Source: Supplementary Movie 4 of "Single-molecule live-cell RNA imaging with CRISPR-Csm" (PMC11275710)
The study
The authors label unmodified, native mRNAs in living cells with a catalytically inactive, GFP-tagged, RNA-guided Csm complex. Many guide RNAs tile the 3'UTR of one mRNA, so that a single molecule carries enough GFP to be seen as a spot. They use this to follow individual mRNAs in the cytoplasm.

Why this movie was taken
It is part of the experiments on blocking translation. A live human U2OS cell, transfected with the Csm complex and 48 guides against MAP1B mRNA (which encodes a microtubule-associated protein), was incubated with 275 µM puromycin, a translation inhibitor, for 60 min before imaging. Single greyscale panel, widefield GFP fluorescence: labelled mRNA is bright against the diffuse signal of unbound complex. The complex has no nuclear localization signal. The box marks a region the authors highlight. Stated rate 10 frames per second; the printed clock runs from 0.0 to 69.8 s. Scale bar 10 µm.

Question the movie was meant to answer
How do MAP1B mRNAs behave over about a minute in a cell whose translation is inhibited?

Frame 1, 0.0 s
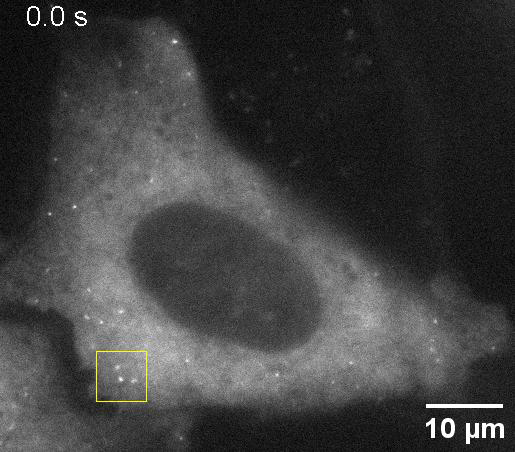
This U2OS cell carries a catalytically dead Csm-GFP complex whose 48 guides tile the MAP1B 3'UTR, so one transcript gathers enough GFP to stand out from unbound complex. That free complex fills the cytoplasm, and the nucleus stays dark because the complex has no nuclear localization signal; we therefore follow only exported mRNA. Normally ribosomes load such a message into a heavy polysome, and its long nascent chains could tether it to other structures. Cytoplasmic mRNAs can diffuse, stay anchored or ride motors along microtubules. Puromycin enters the ribosomal A site, ends the growing peptide early and releases the ribosomes, so the movie asks how these mRNAs behave without active translation.

After an hour in the drug, the cell is still spread, with an intact-looking nucleus. A few dozen sparse puncta, probably mostly single mRNAs, lie both near the nucleus and out in the protrusions, one of the brightest near a protrusion tip. So peripheral MAP1B mRNA is present despite the block, though it may have arrived earlier. The boxed region holds three separate puncta near the cell edge. Differences in brightness could reflect focus, guide occupancy or several mRNAs together. A single frame cannot show whether any are moving.

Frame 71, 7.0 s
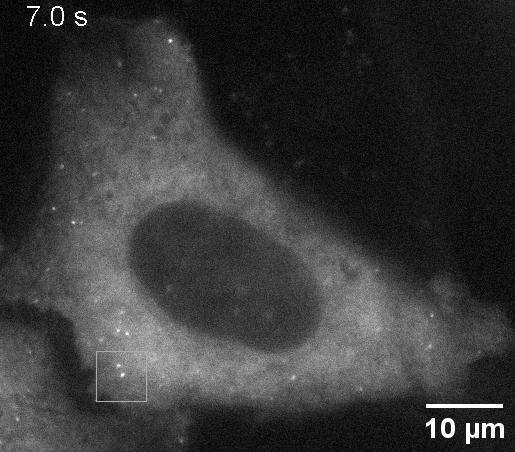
Without active translation, the MAP1B mRNAs keep moving, but to very different degrees, which argues against one common state such as all being anchored or all being freely mobile. In the boxed region, two puncta stay about 1.2 µm apart and jitter within about half a micron of where they began. Their former neighbour splits into two fainter puncta within 0.2 s, so it was probably two mRNAs crossing: one lingers beside the lower mRNA for about 2 s, the other moves off toward the nuclear side of the box, and neither remains at 7 s.

On the side of the cell facing away from the long protrusion, one mRNA ends about 2 µm off, after a quick step and a partial return, while its neighbour shifts less than 1 µm. Along the margin of the long protrusion another creeps about 2 µm toward the cell body. Quick steps with reversals fit diffusion through crowded cytoplasm, though motor transport is not excluded. Two faint puncta near the cell edge do not move at all, and may be anchored mRNAs or non-mRNA fluorescence. Because puromycin should have stripped most ribosomes, nascent chains probably do not explain the confinement; cytoskeletal contacts or RNA-binding proteins could.

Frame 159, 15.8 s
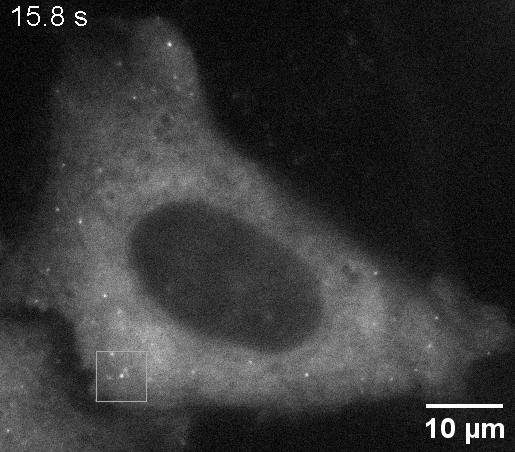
Two neighbouring MAP1B mRNAs stay held near each other through this interval, so confinement is outlasting any one collision. In the boxed region, the lower mRNA remains within a few tenths of a micron of its 7 s position. The upper one shifts nearly 1 µm around it, becoming fainter but staying about 1 µm away throughout. Near the end the lower mRNA dims by about a third while one or two faint puncta appear beside it, abruptly enough that gradual bleaching does not explain it; it may have been more than one mRNA, or tilted out of focus. A weak shared contact or a small crowded pocket could hold the pair.

Other mRNAs are far more mobile. The pair between the box and the nucleus disperses within about 1.4 s, and puncta come and go nearby too quickly to be matched with confidence. The mRNA along the margin of the long protrusion continues inward to about 10 s, some 3 µm from where it started, then heads back toward the tip. At roughly 0.4 µm/s, with pauses, this back-and-forth is slow for a motor and could be diffusion along a narrow edge. By contrast, the mRNA near the other protrusion tip and the two on the side away from the long protrusion end within about 1 µm of their 7 s positions. Intermittent binding plus diffusion fits best.

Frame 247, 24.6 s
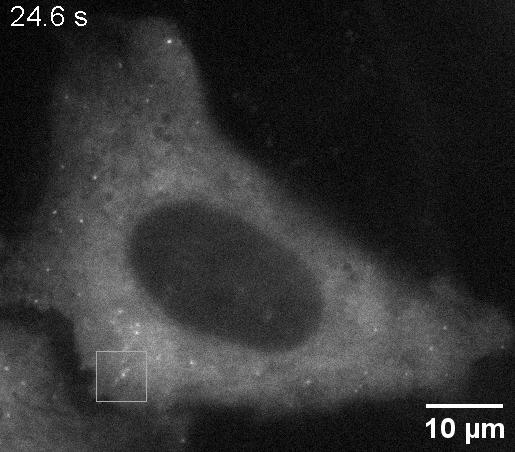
Puromycin-treated MAP1B mRNAs are still sorting into held and mobile molecules, and several contacts now look long-lived. In the boxed region, the lower mRNA ends within about 0.3 µm of its 15.8 s position and the fainter upper one stays with it, their spacing swinging between about 0.8 and 1.4 µm. That fits two molecules each loosely held rather than rigidly joined. The tip mRNA and the two on the side away from the long protrusion also end within about half a micron, and the two faint edge puncta remain fixed.

Nearer the nucleus, one mRNA holds its site from about 16 to 19 s, then steps more than 1 µm toward the nucleus within a second and pauses again, a visible release and recapture. In the long protrusion, the mRNA that had drifted inward reaches the tip region again by about 19 s, having covered some 4 µm outward. Two bright puncta about 1 µm apart appear between box and nucleus within the last 1.4 s, probably by diffusing into place or into focus. With most ribosomes presumably released, this persistent holding probably reflects RNA-binding proteins or cytoskeletal crowding rather than translation.

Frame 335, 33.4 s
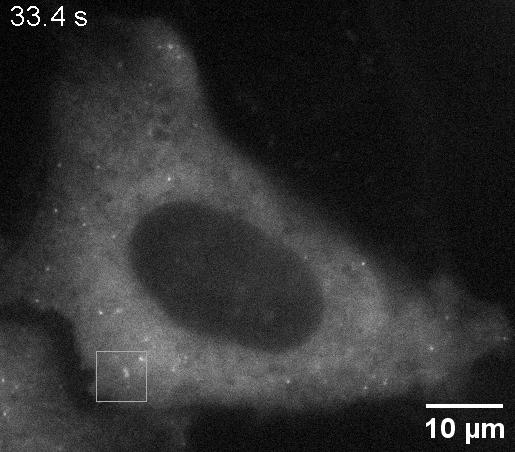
The two boxed MAP1B mRNAs begin to close on each other, the first sign that their shared pocket is drawing them together. Both keep their places until about 29 s, roughly 1 µm apart; the lower one then shifts about 0.6 µm toward its upper neighbour, and by 31 to 33 s they are only 0.6 to 0.7 µm apart and blend into one elongated spot. A third, fainter punctum flickers beside them from about 29 to 33 s. The mRNAs may share a crowded pocket, a flexible anchor or a condensate, but widefield overlap does not prove binding to each other.

The bright pair between box and nucleus disperses within 1.4 s, so it was a passing encounter. Another pair there, about 1 µm apart, lasts from 29.0 to 30.4 s and is gone by 33.4 s. The tip mRNA and the two opposite the long protrusion end within about 0.7 µm. The two faint edge puncta stay fixed, but one loses about half its brightness within a second near 32 s without moving, as a surface-stuck spot with few labels might. Apart from such fixed spots, local confinement with occasional escape still fits.

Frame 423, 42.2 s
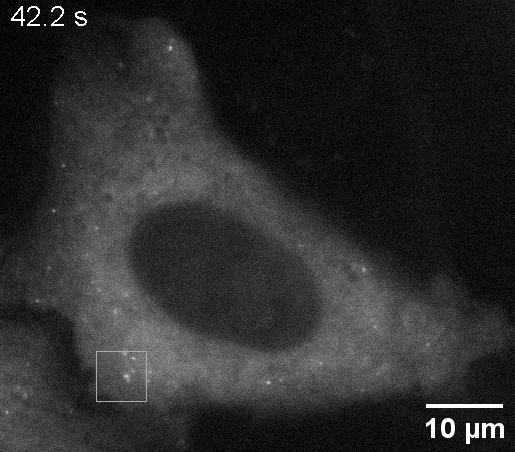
The boxed MAP1B mRNAs keep drawing closer while rearranging, as though settling into one loose assembly rather than locked together. They resolve into two puncta about 0.9 µm apart around 34 to 35 s, then overlap and separate again, most clearly near 38 s, but by 42.2 s their spacing is only about 0.6 µm, half its starting value. The cluster as a whole shifts about 0.6 µm from its 33.4 s position. Once they overlap, which molecule is which can no longer be told. Other mRNAs come and go along the nuclear side of the box.

Holding also occurs deeper in the cytoplasm. Of two puncta between box and nucleus, one stays within about half a micron throughout, while its neighbour is lost by 37.8 s, so perinuclear mRNA is not uniformly mobile. Near the lower cell margin, what is probably one mRNA shifts back and forth by about 1 µm, as expected for diffusion rather than a sustained motor run. The tip mRNA remains held, while nearby puncta disappear.

Different local contacts, not ribosome engagement alone, probably set each molecule's mobility. Bleaching or focus could contribute to the losses, so they do not demonstrate mRNA decay.

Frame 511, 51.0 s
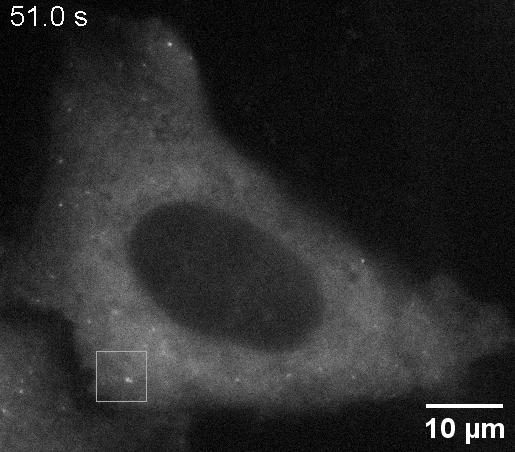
The two boxed MAP1B mRNAs, over 1 µm apart at the start, now largely merge into one compact cluster, so they appear to be gathering rather than only sharing a pocket. Their spacing falls to about half a micron, close to what this imaging can separate. They look almost like a single spot at 46.6 to 48.4 s, show extra faint lobes for under a second around 49 s, and by 51.0 s form a short doublet, rotated relative to before. The cluster stays within about half a micron of its 42.2 s position. A flexible shared anchor or a small condensate would fit better than a rigid complex. Puncta along the nuclear side of the box pass by without joining visibly, so proximity does not capture every mRNA.

Holding can also give way abruptly elsewhere. One mRNA on the margin opposite the long protrusion stays put until 48.0 s, then sits about 1 µm away by 49.6 s. Another at the nuclear rim stays bright for about 2 s and fades sharply at 45.4 s, through release or loss of focus. One of the fixed edge puncta also disappears in place near 45 s without ever having moved, which suits a bleaching or detaching label more than a departing mRNA. The tip mRNA remains held. Weak contacts of differing lifetimes, probably independent of active translation, would explain the mobile cases.

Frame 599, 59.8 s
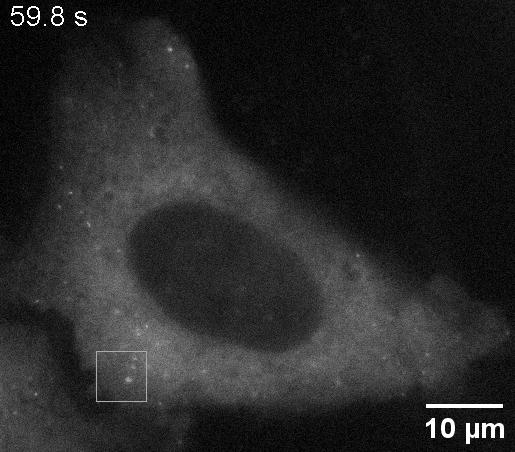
Two kinds of behaviour persist in translation-blocked cytoplasm: MAP1B mRNAs held at a site, and others roaming past. The boxed mRNAs stay merged in one elongated cluster within about 0.2 µm of its 51.0 s position, their spacing about 0.4 to 0.5 µm, so the merging has lasted rather than being a brief overlap. From about 55 s other puncta enter view on the nuclear side of the box, and at 59.8 s two sit roughly 2 to 3 µm from the cluster. They are probably different transcripts diffusing in or coming into focus, and they do not join it.

On the side of the nucleus facing the nearest cell margin, what looks like one mRNA moves outward by over 2 µm from 52.4 to 58.4 s, then turns back toward the nucleus. Its slow pace (about 0.4 µm/s) and the reversal suit diffusion better than a motor run.

The tip mRNA ends about 0.7 µm nearer the cell body, but it has already wandered that far and come back earlier, so this is probably movement within its pocket, about 1.3 µm long, and not protrusion retraction.

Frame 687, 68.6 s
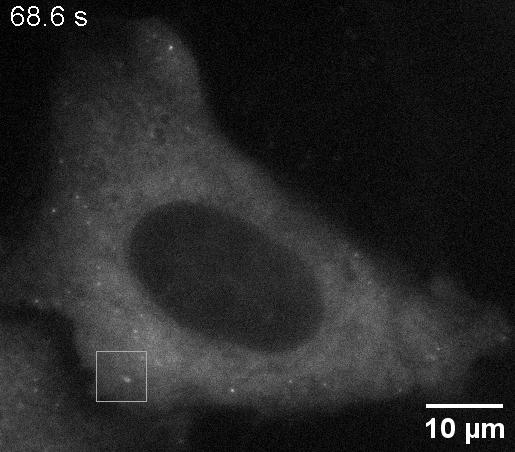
One MAP1B mRNA now makes what looks like a motor-driven run despite the translation block, while others stay held. Along the lower cell margin, a punctum drifts about 1 µm one way by 64 s and returns, then from 66.0 to 68.6 s travels about 4 µm along the edge without a visible reversal. Its pace, about 1.6 µm/s, and unbroken direction are hard to explain by its own earlier jitter; a short microtubule run is the likeliest cause, though the punctum dims briefly midway, so its identity is not certain. In other work, the kinesin KIF1C carries reporter mRNAs at about 2.6 µm/s in fibroblasts (PMC8594469), so the speed is plausible; this movie does not identify the motor.

The boxed pair stays within about 0.3 µm as one compact, partly merged cluster, while its companions toward the nucleus leave within 1.4 s and others come and go nearby. The tip mRNA also ends within about 0.4 µm of its 59.8 s position.

Opposite the long protrusion, one mRNA holds until 62.8 s, shifts about 1 µm by 64.2 s, then wanders locally, as expected when a weak contact gives way. Its neighbour drifts outward almost 1 µm and settles. Active translation is thus probably not required for long-lived contacts or for transport, but this cell alone cannot tell whether puromycin changed how often either occurs.

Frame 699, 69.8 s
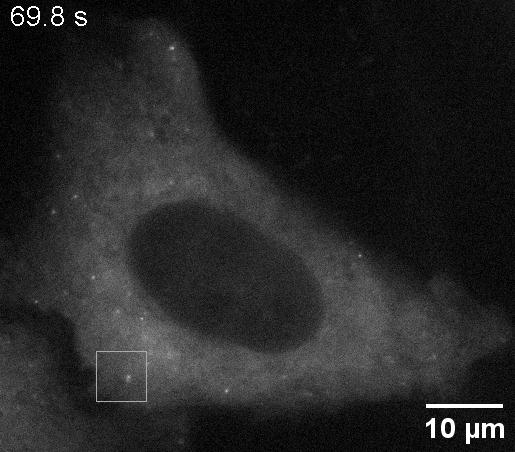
In the last 1.2 s, the MAP1B mRNAs keep the same split between held and mobile, so the translation block has not driven them all into one state. The mRNA running along the lower margin goes on for under 1 µm, until about 69.2 s, and then stops, which suits a short run ending in a pause. The boxed pair ends within about 0.3 µm of its 68.6 s position, still as one merged cluster, but its long axis turns, again suggesting a loose assembly or flexible anchor. The tip mRNA and those at the margin opposite the long protrusion also stay within about half a micron.

Nearby, one mRNA between box and nucleus keeps its site until 69.0 s and is lost from it by 69.2 s, while another shows only briefly, around 69.2 to 69.4 s. Between the nucleus and the margin facing away from the long protrusion, one jumps nearly 1 µm within 0.2 s, then only jitters, as expected for a brief diffusive excursion.

Over the minute, MAP1B mRNA shows long local confinement, passing encounters, one lasting merger of neighbours and one short directed run. Ongoing translation is probably unnecessary for these, although this movie does not measure how complete the block was.

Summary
In this puromycin-treated U2OS cell, Csm-GFP on the 3'UTR marks exported MAP1B mRNA as sparse cytoplasmic puncta. Puromycin ends nascent chains early, so most ribosomes should have left these messages.

The mRNAs neither all stop nor all roam. In the boxed region, two puncta remain neighbours for the whole minute and draw together: about 1.2 µm apart for the first 15 s, 0.6 to 0.7 µm by 33 s, and about 0.4 µm from 55 s on, as one elongated cluster that rotates and ends about 1 µm from the starting site. An mRNA near the protrusion tip wanders within a pocket of about 1.3 µm.

Elsewhere, puncta hold for seconds and then step, as at 19, 49 and 64 s, while others pass within 1.4 s. One mRNA along the lower margin runs about 5 µm in one direction from 66.0 to 69.2 s. Weak, reversible contacts plus diffusion, with an occasional motor run, probably explain this mix. Overall signal dims gradually, so bleaching and focus loss limit how long molecules can be followed.

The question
The movie answers partly. With translation inhibited, MAP1B mRNAs remain in the cytoplasm and periphery and move heterogeneously. Some stay confined for most of the minute, some switch between holding and wandering, and others pass quickly. Two neighbours gather into one cluster. The run along the lower margin, at about 1.6 µm/s, shows that directed movement can still occur, although it is a single case. Slower excursions, along the long protrusion (2 to 19 s) and beside the nucleus (52.4 to 59.8 s), reverse and suit diffusion. The authors' companion movies agree: one mRNA travels more than 10 µm along the margin of another puromycin-treated cell at about 1 µm/s, and directed runs also occur in an untreated cell. Short-range MAP1B motion is similar in these three cells, whereas NOTCH2 mRNA is far more mobile with puromycin than without. With one cell each, this does not settle whether puromycin changes MAP1B mobility, and no movie measures how completely translation stopped.

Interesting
1. Two boxed mRNAs converge and stay merged, closest from about 45 to 69.8 s. They could share a flexible anchor or be joining a condensate; in stressed budding yeast, mRNPs condense widely (PMC12668231). I am confident of the lasting proximity, but not of each molecule's identity after about 35 s or of binding. Two-colour 3D tracking with P-body, ER and microtubule markers, in treated and untreated cells, would test this.

2. A MAP1B mRNA runs along the cell margin late in the movie, so transport probably does not need ongoing translation. I am fairly confident of the movement, less so of a motor. KIF1C, known to carry other mRNAs to protrusions (PMC8594469), is one candidate. Nocodazole and KIF1C depletion with microtubules co-imaged would separate motor runs from diffusion.

3. Held mRNAs let go abruptly, and the tip mRNA stays peripheral, suggesting contacts that do not need ongoing translation. FMRP binds MAP1B mRNA in many cell types (PMC10293283) and is one candidate tether. My confidence is moderate, because focus loss mimics release and residual ribosomes may remain. At least one faint edge punctum neither moves nor dims for the whole minute and is probably not mRNA. Dwell times could be compared in untreated, puromycin- and harringtonine-treated cells, with a nascent-chain reporter and non-targeting guides to exclude such puncta.

